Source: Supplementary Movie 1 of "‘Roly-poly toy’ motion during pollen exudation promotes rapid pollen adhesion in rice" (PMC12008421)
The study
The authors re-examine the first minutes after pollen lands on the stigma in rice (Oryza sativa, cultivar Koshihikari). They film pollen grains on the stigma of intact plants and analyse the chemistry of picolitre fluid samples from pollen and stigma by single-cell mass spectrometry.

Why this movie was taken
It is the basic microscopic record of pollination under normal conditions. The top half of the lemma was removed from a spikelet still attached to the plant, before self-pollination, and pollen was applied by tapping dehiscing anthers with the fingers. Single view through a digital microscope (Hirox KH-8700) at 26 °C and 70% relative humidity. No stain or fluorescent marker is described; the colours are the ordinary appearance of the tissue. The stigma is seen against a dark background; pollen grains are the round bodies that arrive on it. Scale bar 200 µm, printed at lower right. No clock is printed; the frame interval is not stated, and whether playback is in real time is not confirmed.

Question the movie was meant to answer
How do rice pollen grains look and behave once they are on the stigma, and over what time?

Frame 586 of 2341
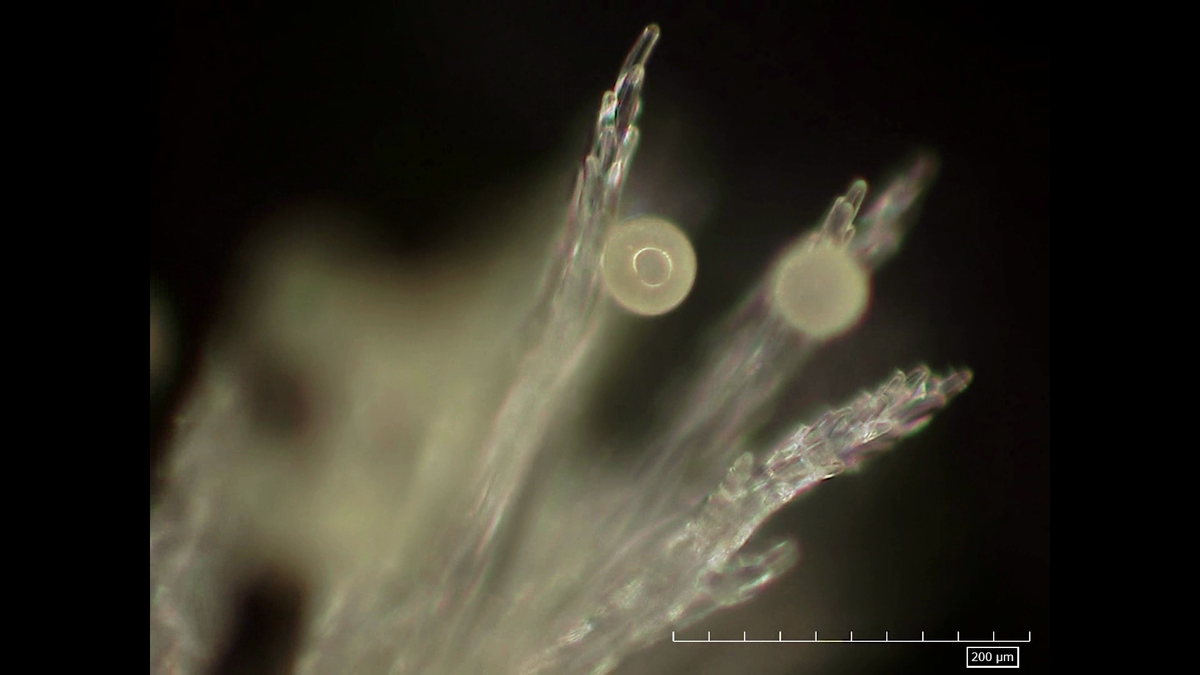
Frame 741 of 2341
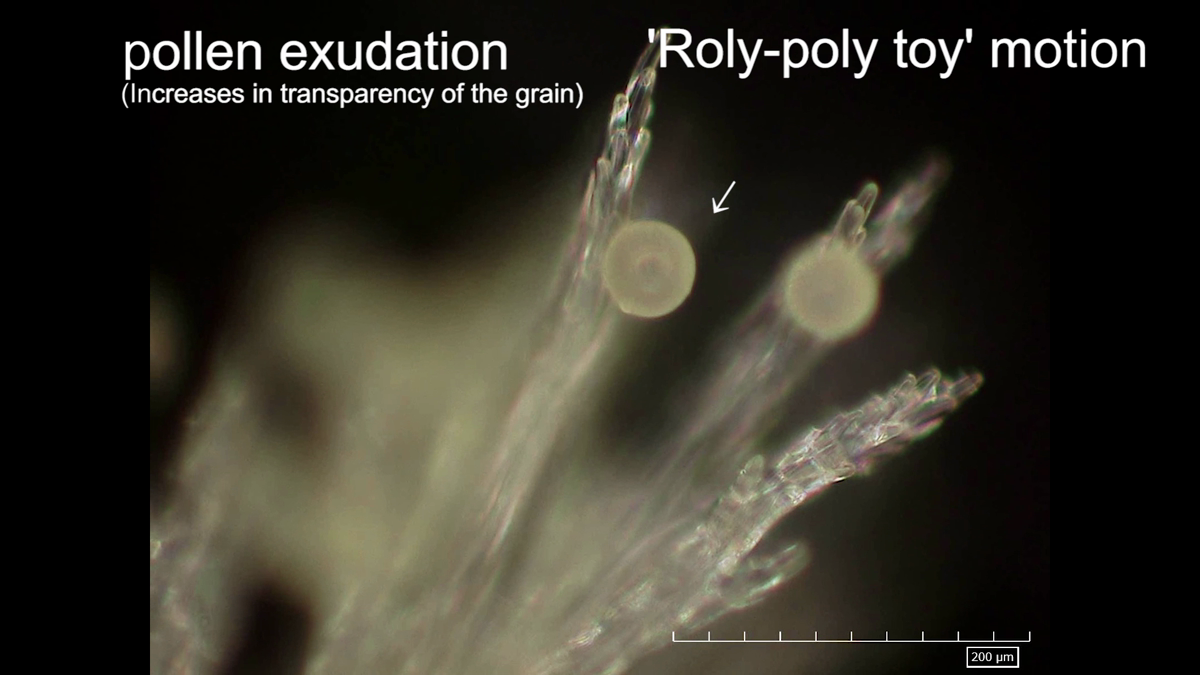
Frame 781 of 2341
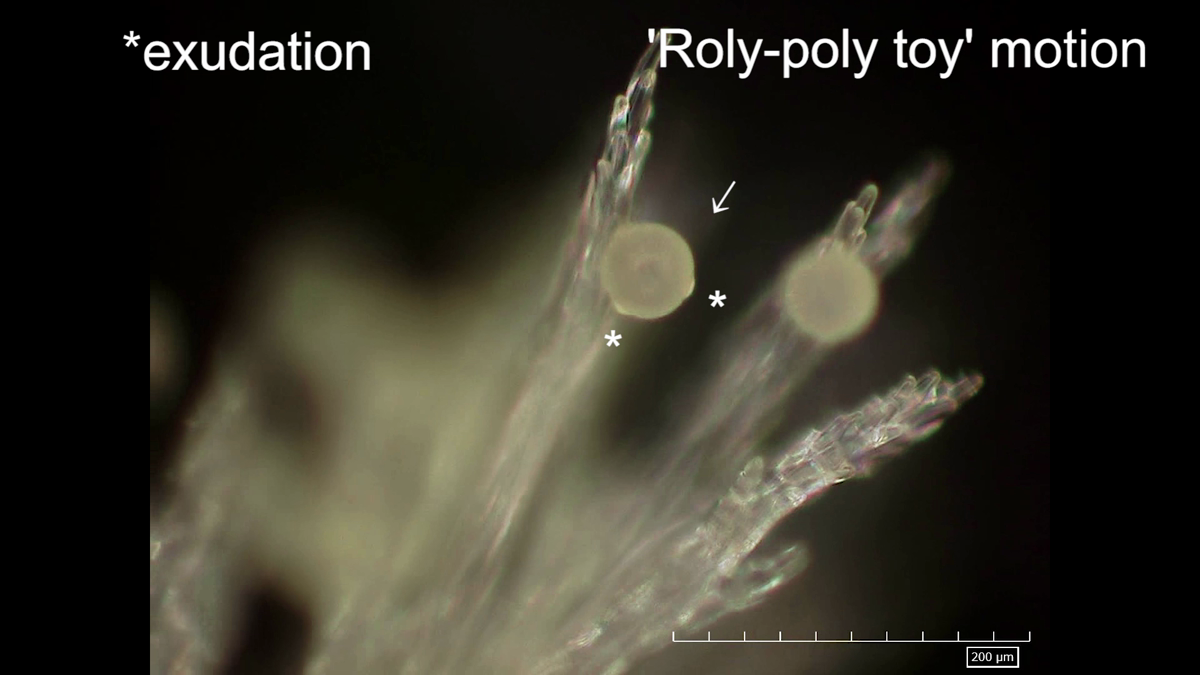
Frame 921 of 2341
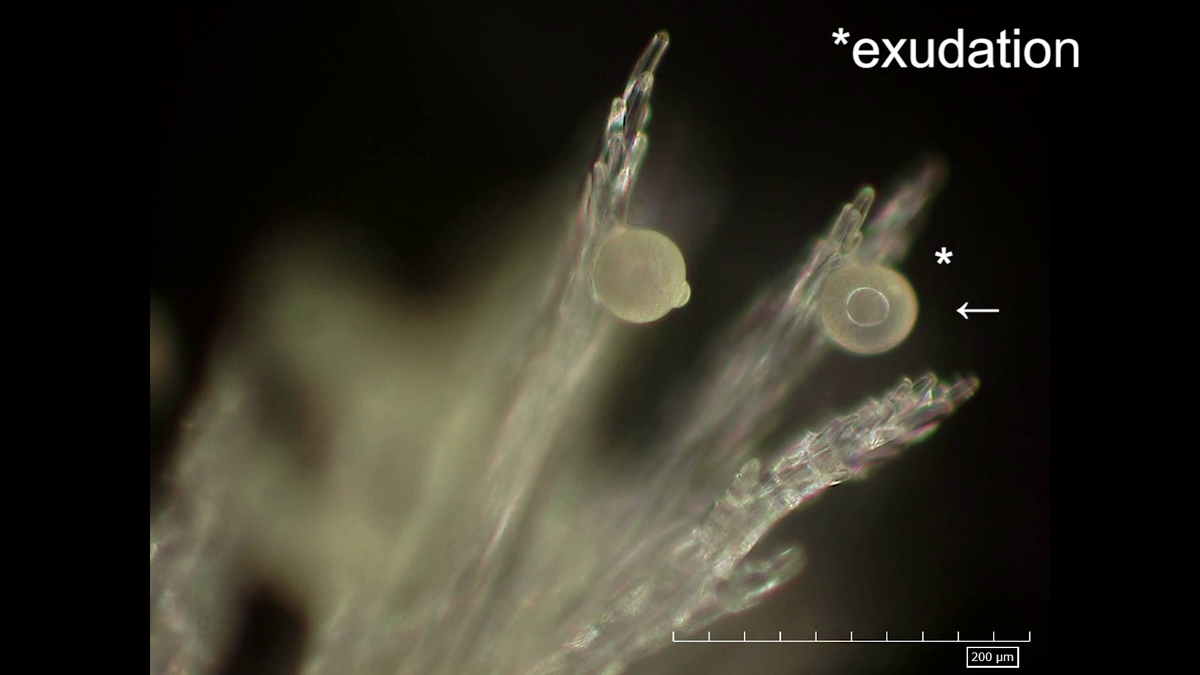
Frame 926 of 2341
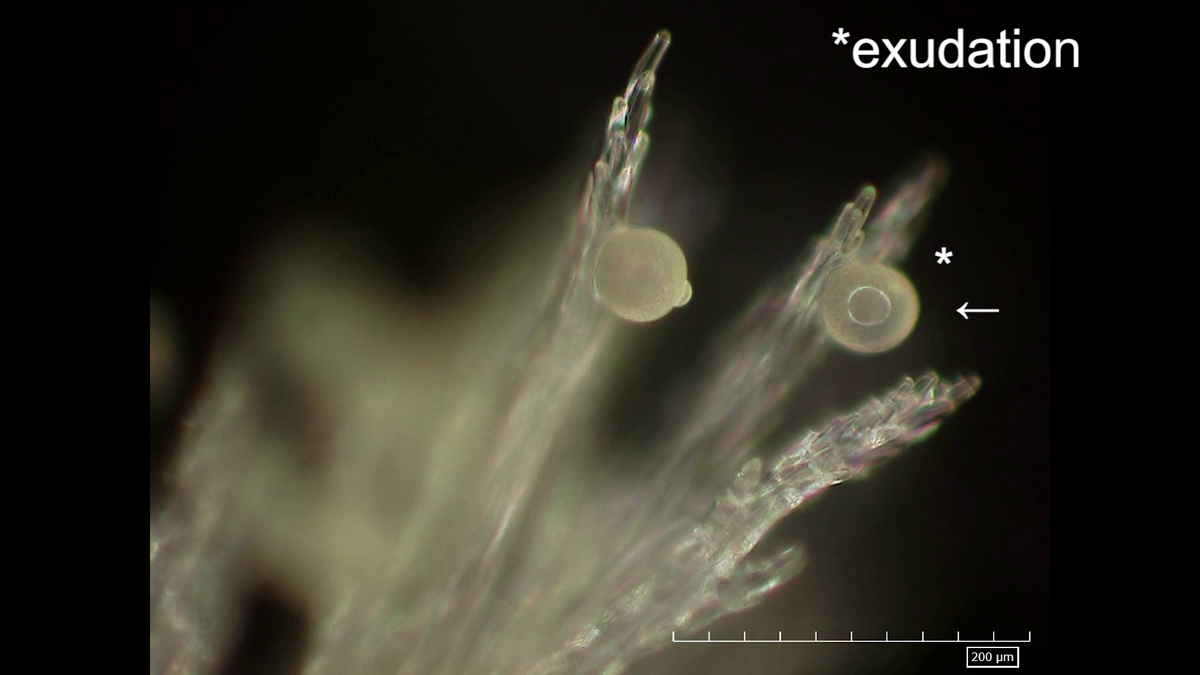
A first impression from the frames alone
Transparency rises only transiently: the grain darkens, loses its reflected ring, then partly brightens as droplets grow. In the frames, this grain dims by about a tenth while its neighbours keep their brightness. Its sharp ring disappears at the jump, and its body is brighter again by about frames 876-926, when the dome is established. The caption records only the rise in transparency. The inference is that a thin film first wets the textured wall, reducing scatter and disturbing the reflection, and then retracts into beads. Reuptake, or a reversible change in the cytoplasm, would look similar. Focus shift and rotation may explain part of the recovery.

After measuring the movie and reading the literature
Darkening sweeps across one landed rice pollen grain
In one movie both rice pollen grains on a stigma suddenly darkened while holding still; in one of the two the darkening crossed the grain from the stigma-branch side, and later brightening differed between the two grains, so whether liquid came and went is not settled.

What could not be tested comes first. Nothing in these movies identifies a liquid, the other two movies begin after the onset, and the directional sweep was found in 1 of 2 grains. The evidence is two grains in one movie.

Both grains darkened suddenly while holding still. Grain A had been steady (sd 0.06 on 136) and fell 9% by frames 697-709, while grain B changed 0.2% and the lower branch 1.4%. Edge sharpness hardly changed, and surface marks kept their place within a pixel, though they were lost at the later jump. Exposure, focus and rotation are therefore poor explanations of the fall.

In grain A the darkening was graded. The upper-left and branch side reached half-dimming at frames 678-684, the free lower right at 687-688. A plane explains 87% of the variance, and null intervals show no dimming. The sweep lasted about 11 frames, near 0.4 s if playback is real time. The ring lost part of its contrast before the jump and the rest with it.

Grain B, motionless and with a sharp ring, lost about 8% in its lower-right sector in about eight frames; a smooth patch with a margin replaced speckle. No direction could be fitted (R2 0.05). Wetting of the wall is the likeliest cause; an internal change of water or refractive index remains the main rival.

The recoveries disagree. Grain A's mean rises to 0.97 by frame 917, but this averages a free half that overshoots to 1.02-1.04 and a branch half that stays near 0.90-0.92. It starts at the jump and stalls while the dome grows, so rotation and lighting geometry are the better explanation there, although the grain's centre does recover. Grain B counts the other way: about 78% of the lost brightness returned by frames 1309-1321 and its texture came back. A film that slowly leaves would do this. The first reader's reversible film is thus weakened in grain A and kept alive by grain B.

The paper already reports that transparency 'instantly increased' as exudates ran through exine spaces toward the contact site. Its figures that I opened show cartoons, stills, volume and motion, with no brightness, direction or recovery. What is left as new is a measured course in two grains and, in one, a sweep starting at the branch side. Older rye work was not reachable. Interference imaging of many grains from capture onward would decide it.

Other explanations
1. Exposure, focus or drift for the darkening: controls flat, limb steady. About 3%.
2. Rotation or tilt for the darkening: marks fixed within 1 px; about 3%. It remains the preferred cause of A's recovery.
3. Water or refractive-index change inside wall or cytoplasm, starting at the branch side: also directional, not excluded; B's sharp-margined smooth patch favours the surface. About 25%.
4. Film retracting into beads as cause of recovery: for, B's slow return of brightness and texture and recovery of A's centre; against, A's one-sided overshoot and flat brightness while the dome first grew. About 25-30%.
5. Reuptake of liquid: A's dome grows rather than shrinks, 797-1201; not measured in B. About 5%.
6. Video compression: may sharpen single steps (681-685; 873-881) but does not give A's graded sweep with flat controls. About 4%.

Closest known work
PMC12008421 (source, opened) is the nearest: same event, same movie, transparency rise reported as instant with exudate filling exine space toward the contact site. Left as new: the measured size, the graded sweep in one grain starting on the branch side, and the later course in two grains. PMC7465243 (opened, keyword passages): review of rice pollen adhesion and hydration; no optical sweep in passages read. PMC7210763 (opened, keyword passages): Arabidopsis hydration followed by grain shape; no optical front in passages read. PMC12144065: abstract opening only, not opened. Heslop-Harrison's rye exudation work was not retrieved in seven searches and may contain the wetting observation.

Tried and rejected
Planar sweep in grain B: not found (R2 0.05). Dimming in Movie 2: none. Rotation during A's fall: rejected, marks within 1 px. Exposure and focus for A's fall: rejected. Tight coupling of A's recovery to dome onset: not found. My own earlier statement that B did not recover was wrong: over a longer window it recovers about 78% of the sector loss, with texture. B at 1325-1333 (129.2) was set aside because both grains step up there, near a cut. Texture is a noisy film detector and is used as support only.

